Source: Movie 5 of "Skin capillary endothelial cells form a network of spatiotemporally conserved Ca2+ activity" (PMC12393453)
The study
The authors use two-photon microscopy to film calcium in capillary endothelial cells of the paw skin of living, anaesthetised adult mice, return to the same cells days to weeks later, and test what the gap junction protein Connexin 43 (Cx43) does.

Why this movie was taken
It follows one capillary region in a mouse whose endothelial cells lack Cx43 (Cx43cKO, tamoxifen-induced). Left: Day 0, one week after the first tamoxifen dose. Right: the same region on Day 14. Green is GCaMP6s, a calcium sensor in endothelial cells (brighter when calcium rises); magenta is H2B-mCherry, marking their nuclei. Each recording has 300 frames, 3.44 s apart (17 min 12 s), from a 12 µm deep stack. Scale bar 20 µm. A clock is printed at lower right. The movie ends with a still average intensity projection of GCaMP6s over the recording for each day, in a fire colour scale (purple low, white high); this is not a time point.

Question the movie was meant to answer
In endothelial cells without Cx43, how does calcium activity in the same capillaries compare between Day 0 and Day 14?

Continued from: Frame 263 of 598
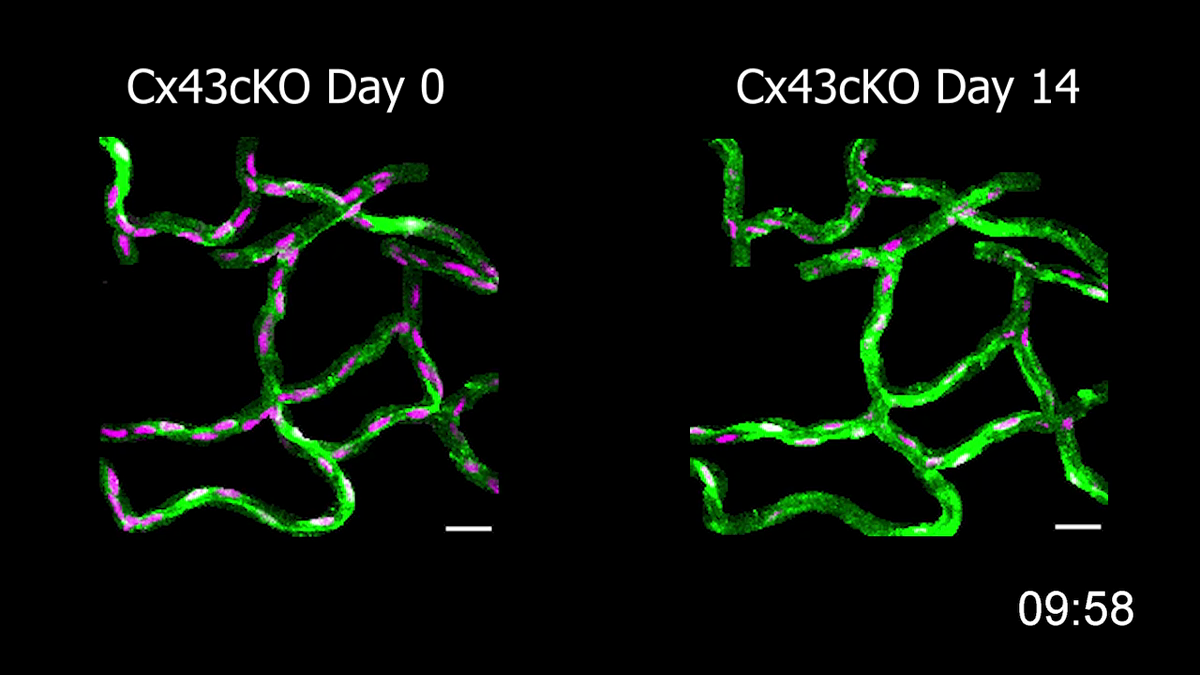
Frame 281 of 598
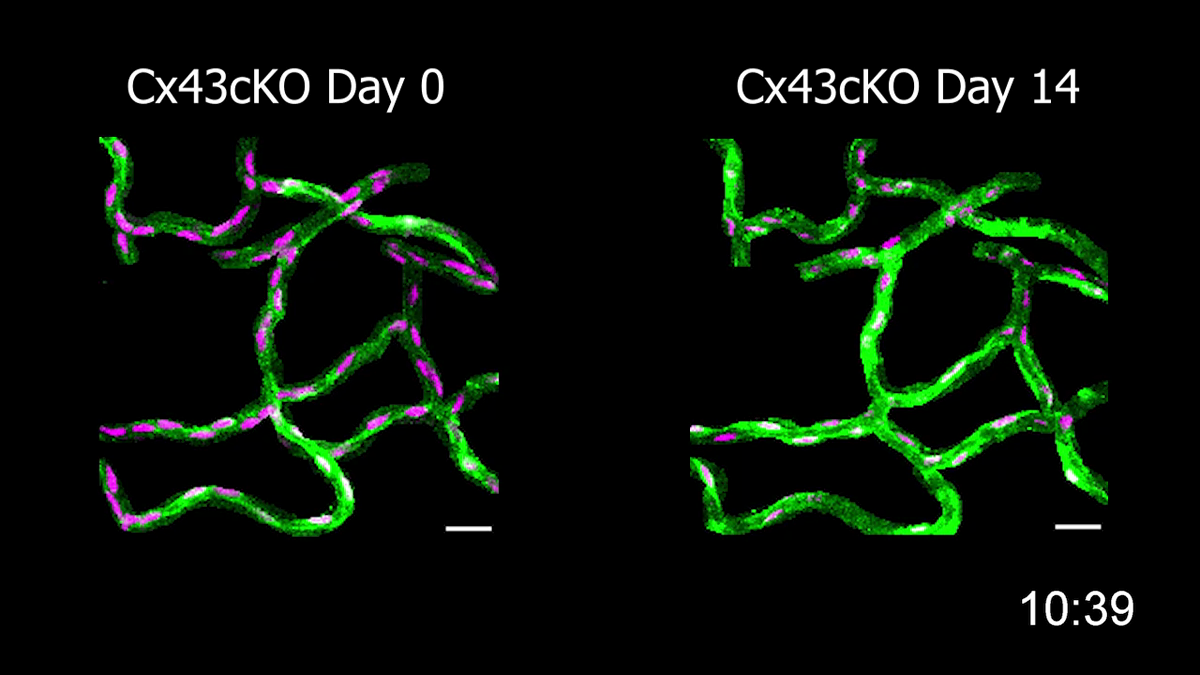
Endothelial cells on both days continue to exchange active and quiet states, and on Day 14 the central cells hold calcium high while their neighbours rise and recover. There, the upper stretch of the right-hand vessel, raised since about 09:37, waxes at 10:02 and 10:26 without returning to its resting level between, then recovers quickly by 10:39. This is therefore one elevation of about a minute with fluctuations, which fits repeated release on top of continuing entry, though a fluctuating outside stimulus could do the same. The vessel right of the upper crossing, raised since about 09:44, stays high over nearly the same minute and only begins to fade near 10:39, so the two sites may share a trigger. The upper left cell strengthens.

On Day 0, the lower right branch pulses again, while the narrow strip along the right-hand vessel has cleared. The upper left cell is losing its long elevation as the left part of the upper vessel regains signal. The top of the central vessel brightens briefly around 10:26 without lighting the vessel below, which again suggests limited spread. Repeated firing in the same places suggests that some cells are persistently excitable.

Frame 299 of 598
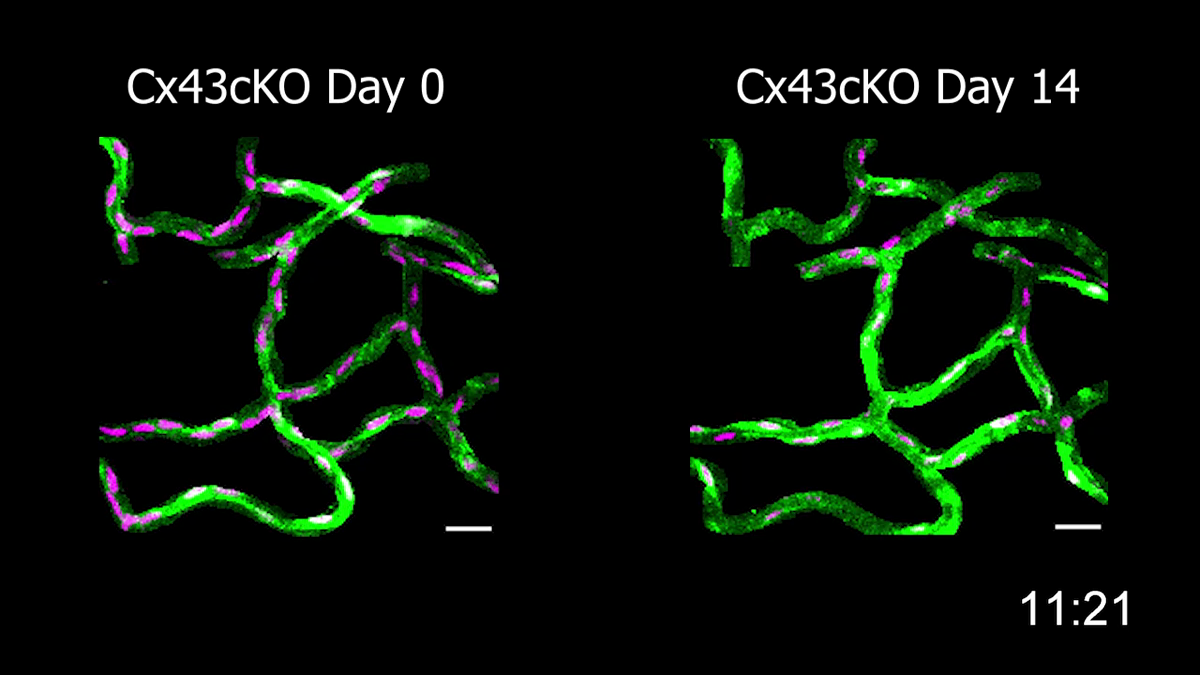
Endothelial cells on Day 0 now show more activity around their longer plateaus, with pulses and sustained rises side by side. The cell at the right-hand end of the central connecting branch is bright at 11:00 and back near baseline by 11:07, with little change in the vessels it meets. This is what brief store release followed by fast clearance would look like, and the lack of spread again fits weak coupling. The cell at the central junction instead rises around 11:00 and is still raised at 11:21, as the arm above the upper crossing comes on. The lower right branch dips by 11:07 and partly rises again. The left part of the upper vessel has strengthened since 10:39 and the lower loop stays raised, so long elevations are not confined to Day 14.

On Day 14, the vessel right of the upper crossing loses its elevation by about 11:00, while the far left end of the same upper vessel lights from 11:17. The right end of the lower connecting branch regains signal, and the central plateau persists. Broad, steady central activity still distinguishes Day 14.

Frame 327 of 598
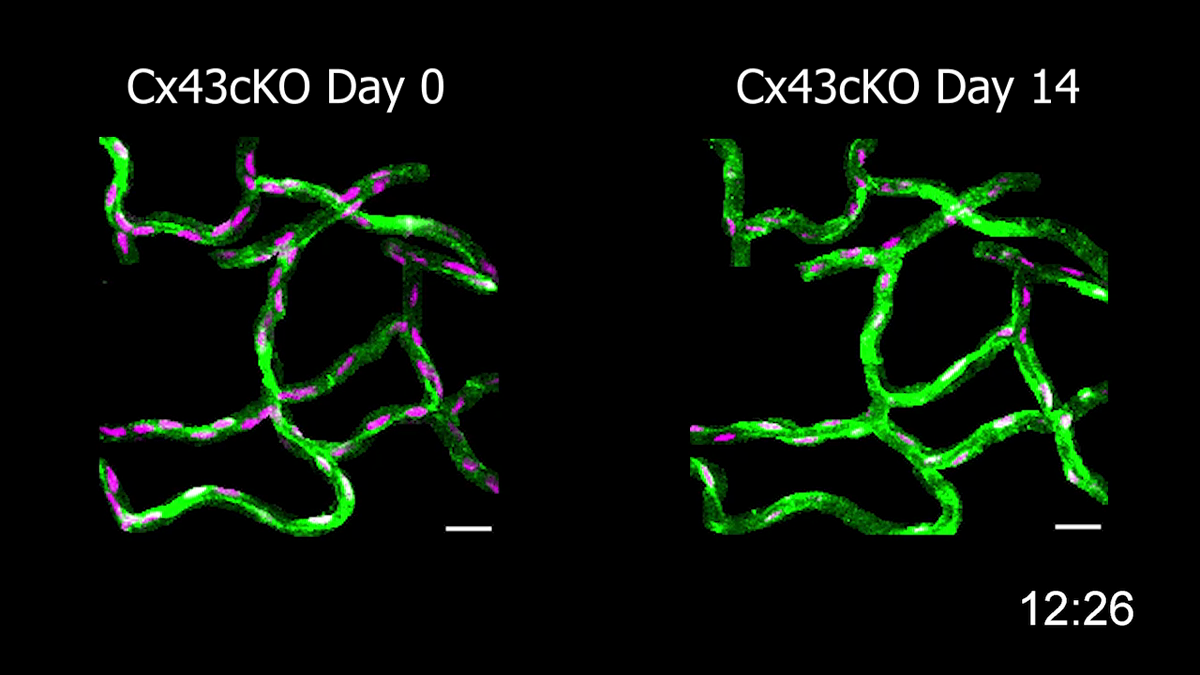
On Day 14, calcium sweeps along the upper vessel from cell to cell, the clearest travelling signal so far. From its left end, raised at 11:17 to 11:21, the signal reaches the crossing at 11:31 and stops sharply about 60 µm along at 11:38, a speed near 3 µm per second; a weak rise appears beyond that border at the same moment. The first cell recovers by about 11:55, while the cell spanning the crossing holds its calcium past 12:26. Slow spread with a step at a cell border fits regenerative release handed on through residual connexins or a paracrine signal, and separate decay fits local clearance. Without Cx43, neighbours can thus still be recruited, though here only along part of one vessel.

By 12:26 the cell at the lower right junction, quiet at 12:16, and the stretch above it are raised, with a brief flicker in a strip higher on the right-hand vessel. The branch below the junction had been losing calcium since about 11:41, but its upper part is raised again. The upper left cell recovers and the central plateau persists.

On Day 0, the arm above the upper crossing and the lower right branch recover, whereas the upper left vessel gains signal and the lower central vessel rises from 12:19. The lower loop and upper vessel hold their elevations, so Day 0 cells still combine turnover with lasting signals.

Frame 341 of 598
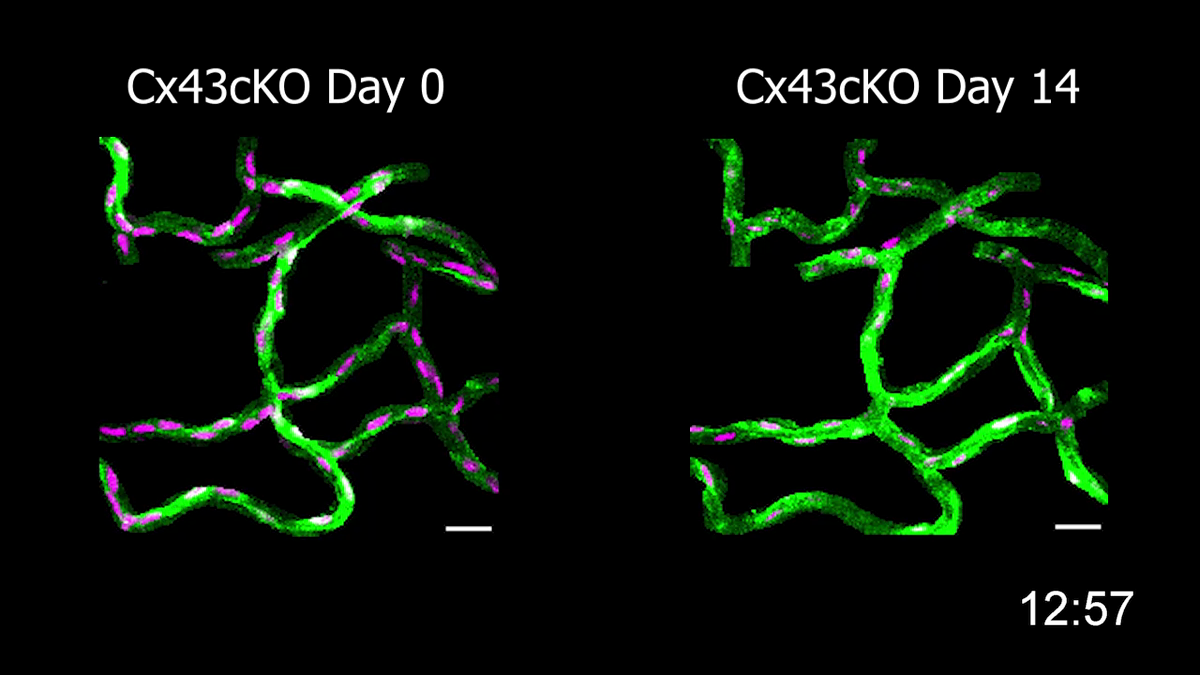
On Day 14, the endothelial cells that fired together around the lower right junction now recover separately, again suggesting that each cell sets its own clearance even when onset is shared. The junction cell loses most of its calcium within about 10 seconds, and the thin strip higher on the right-hand vessel clears too. The stretch just above the junction is still partly raised at 12:57, and the branch below keeps a strong signal. The vessel right of the upper crossing ends its elevation more gradually, mostly by 12:47. The central plateau continues through all of this.

On Day 0, activity instead builds along the central axis. The top of the central vessel brightens by 12:36, the arm above the upper crossing by 12:54, and the start of the connecting branch at the central junction by 12:57, while the lower central vessel and loop stay high. This could be slow paracrine or residual-connexin recruitment, but these sites have fired separately before, so independent release is equally plausible. For now, the days differ less in central activity than earlier.

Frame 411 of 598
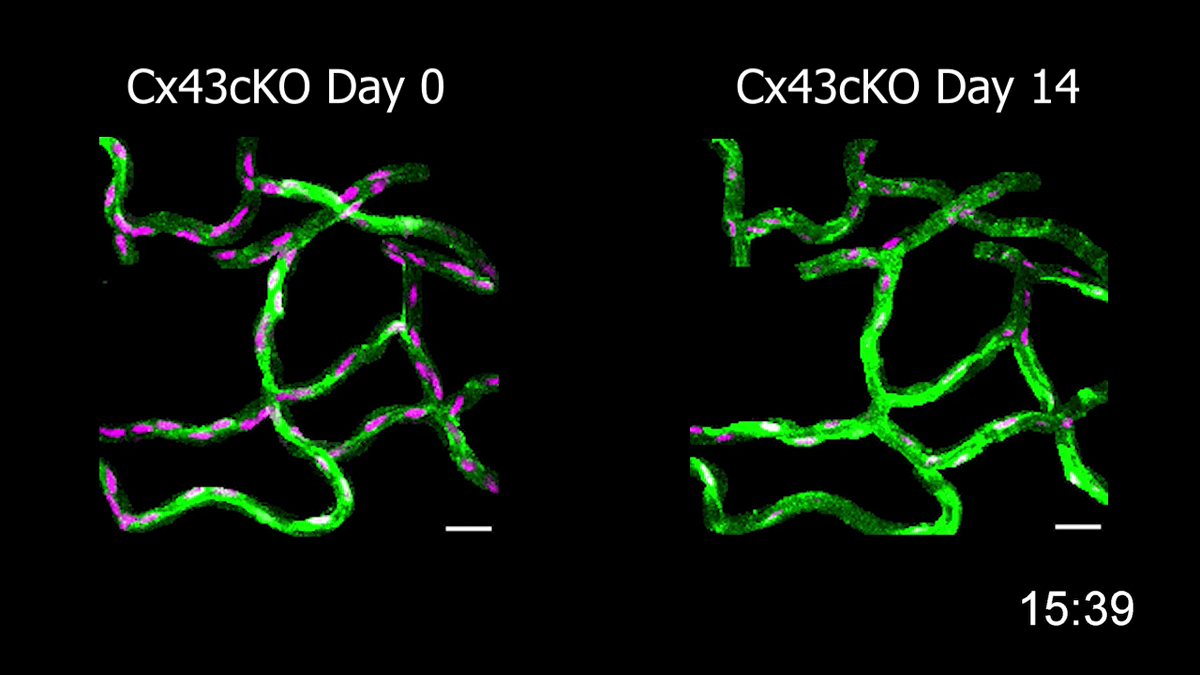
Endothelial cells on Day 0 quickly lose most of the activity that had built along the central axis, so the convergence between days I noted at 12:57 was only partial and brief. The start of the connecting branch and the arm above the upper crossing recover by 13:24. The top of the central vessel fades by 13:18 and flares once near 13:38, and the lower central vessel settles to an intermediate, fluctuating level by 13:50, whereas the lower loop stays raised. The upper central vessel then fires again by 15:11 and is still high at 15:39, when the right end of the connecting branch also lights. The lower right branch rises by 13:24, falls by 13:52 and rises again by 14:20. Such recurrence in the same cells suggests lasting local excitability, perhaps set by store content and IP3 sensitivity.

On Day 14, the central plateau persists, now for over 15 minutes, probably needing continued calcium entry or release. Around it, an upper left cell pulses between 13:38 and 13:59, and the far end of the left connecting branch strengthens slowly from about 15:00.

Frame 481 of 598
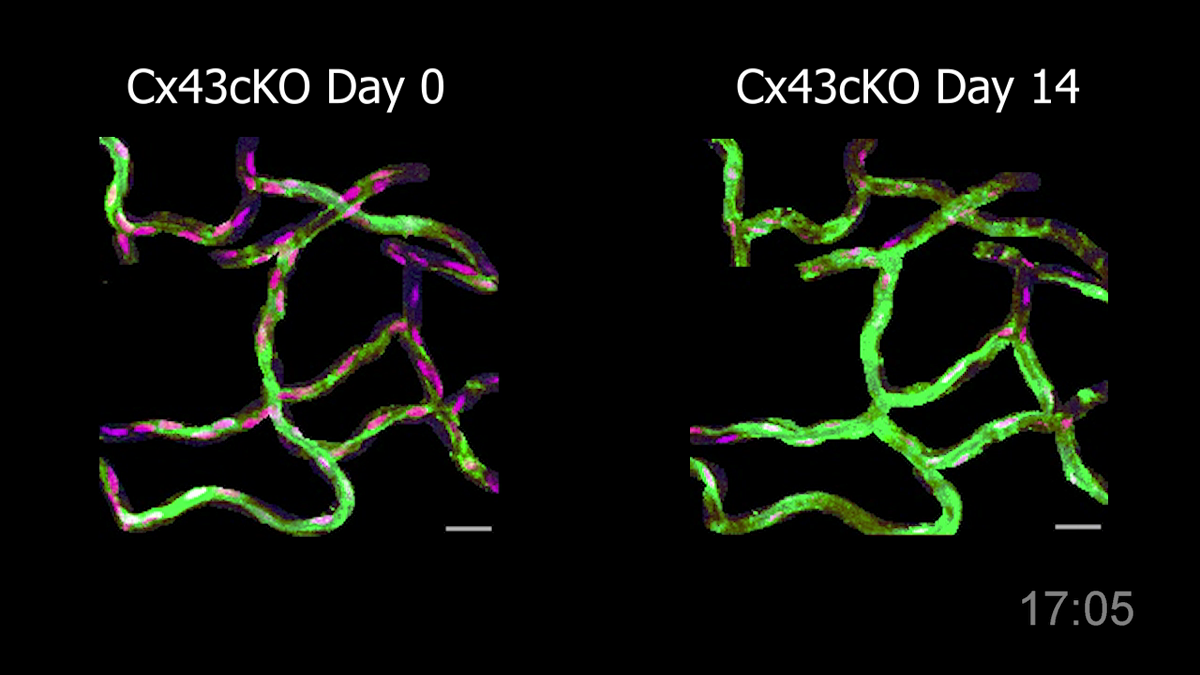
On Day 0, endothelial cells keep passing through calcium rises and recoveries to the end of the recording. The upper central vessel holds its rise to about 16:13, by which time the stretch down to the central junction is also high; the upper part has faded by 16:30, whereas the lower part is still raised, if slightly weaker, at 17:01. The lower connecting branch is bright near the loop at 16:06, then at its far end and the adjoining right-hand vessel by 16:30. This order suits slow residual-connexin or paracrine spread, but separate releases could produce it too. The right end of the upper connecting branch clears by 15:46, so its rise was brief. The lower loop's right side declines while its left side stays high.

On Day 14, the central plateau lasts through the final time point, probably reflecting continued calcium entry or release; Day 0 central cells instead cycle. After 17:05 the movie fades into its average projection, so later shifts are not calcium changes.

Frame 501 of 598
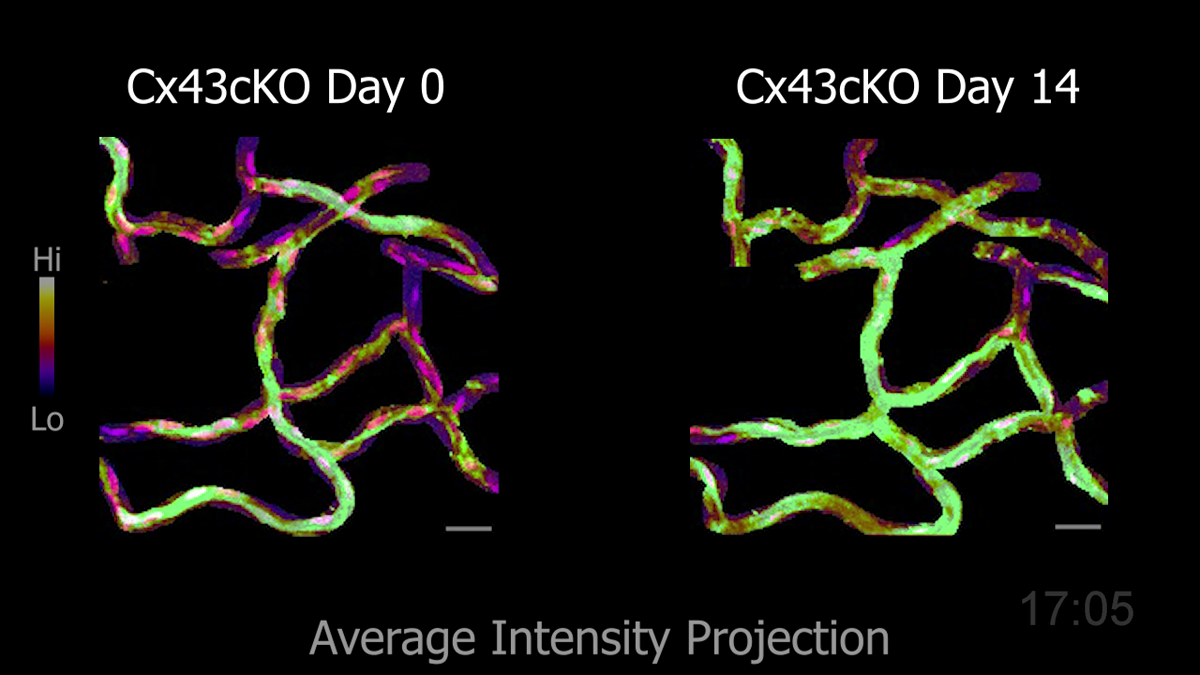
The endothelial cells show no new calcium events here: the clock stays at 17:05 while the last time point blends into the average over the whole recording. That average weights each cell by how high its calcium rises and how long it stays up, so brief pulses count for little and plateaus dominate.

While the two images are still mixed, the emerging pattern fits the earlier notes. On Day 0, the high values lie along the lower loop, the lower central vessel and the upper vessel, where cells held or repeatedly regained raised calcium, while the upper right-hand vessel is low. On Day 14, the central vessel and its branches are high, but much of the lower loop is only intermediate. The sustained activity therefore seems partly relocated as well as broader, perhaps because more cells hold signals longer after two further weeks without Cx43, although session differences in imaging or flow could contribute. The full projection is needed to judge this.

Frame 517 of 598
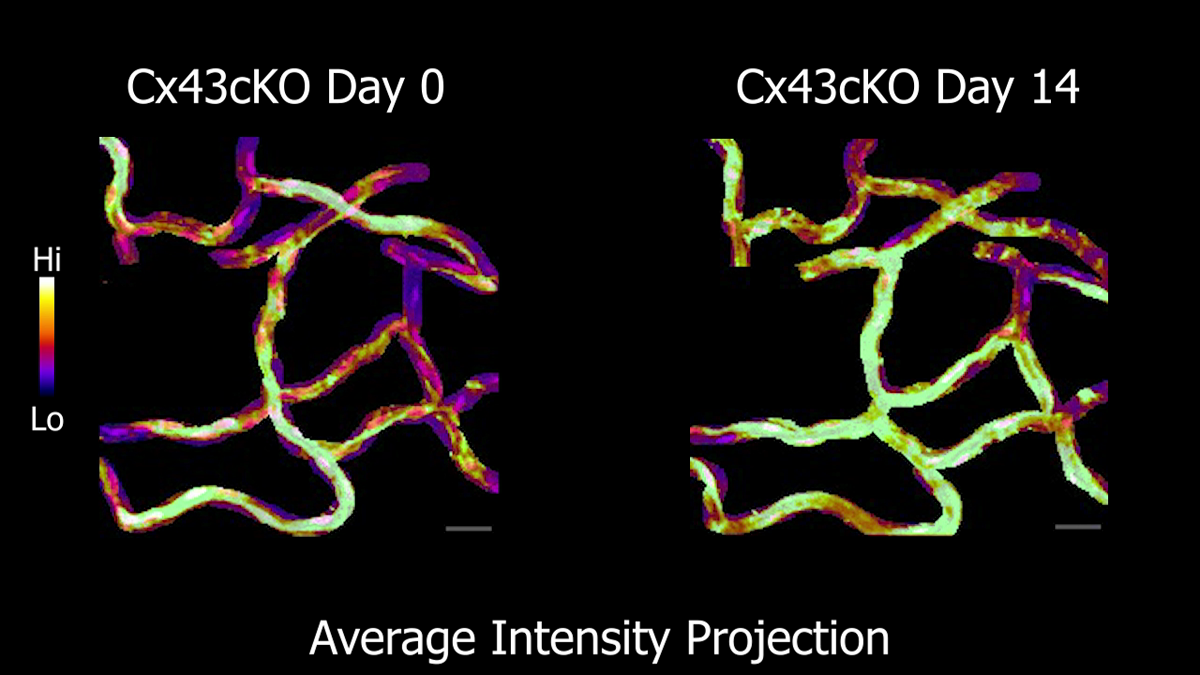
The endothelial cells show no new calcium activity here, because the last time point is still giving way to the time average and its GCaMP6s and nuclear signals remain mixed in.

The clearer average does let sites be compared across the two weeks. The upper stretch of the right-hand vessel averages low on both days, although its Day 14 cells pulsed repeatedly, so frequent brief release there added little sustained calcium. The bend of the lower loop, the stretch joining it to the central junction and the far upper left vessel are high on both days, which may reflect a lasting local property such as flow or channel content. Other sites differ: the Day 0 upper vessel around its crossing averages high but is intermediate on Day 14, while the Day 14 central vessel and connecting branches have gained.

Two further weeks without Cx43 therefore do not coincide with a uniform rise. Some cells could be clearing calcium more slowly while others quieten, but without a Cx43-intact control this remains a guess.

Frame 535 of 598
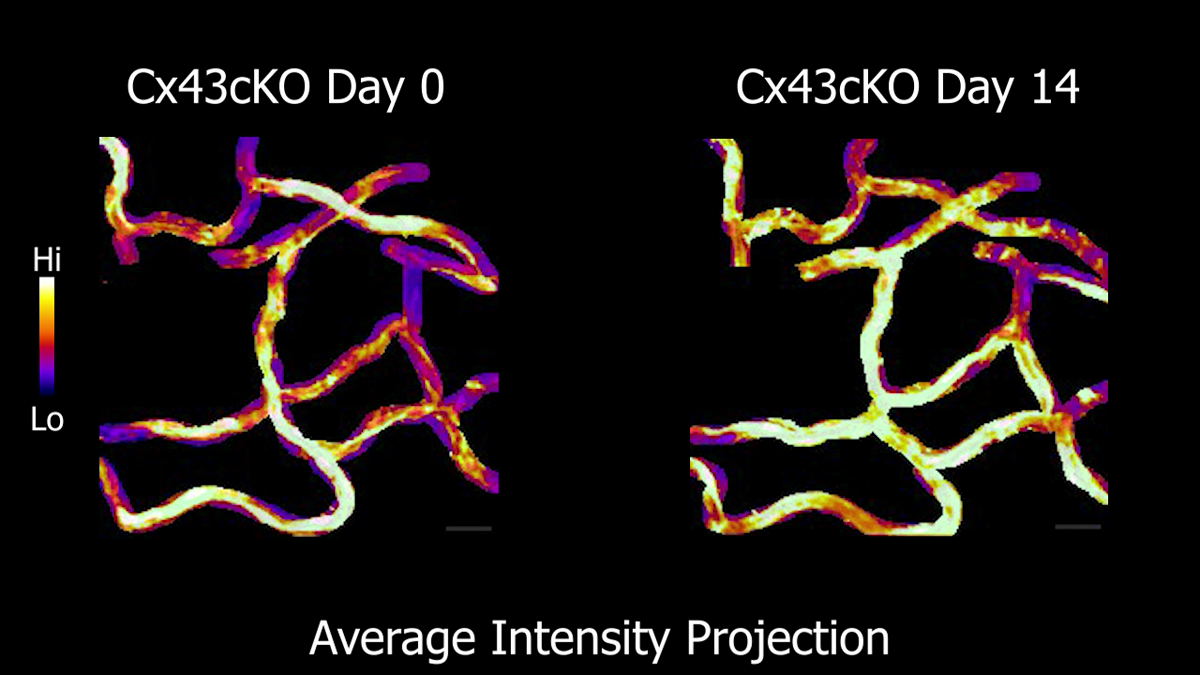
The endothelial cells show no new calcium activity, as the last time point has now almost faded from the average over each recording. Steep local differences survive 17 minutes of averaging. On Day 0 the bright upper vessel meets a low branch at its left end, and on Day 14 an intermediate stretch of the lower loop adjoins a very high bend. Neighbouring cells therefore kept different average levels, which fits limited exchange between them, though unequal GCaMP6s content could add to it. The Day 14 central vessel and connecting branches sit near the top of the scale, so differences among their cells may be hidden.

Day 0 is not a state before Cx43 loss. It is already a week after the first tamoxifen dose, and in heart cells Cx43 has a half-life of 1 to 5 hours (PMC6529437), so both days may reflect Cx43-deficient cells. The shift between them could then be slow adaptation, continuing protein loss or session differences.

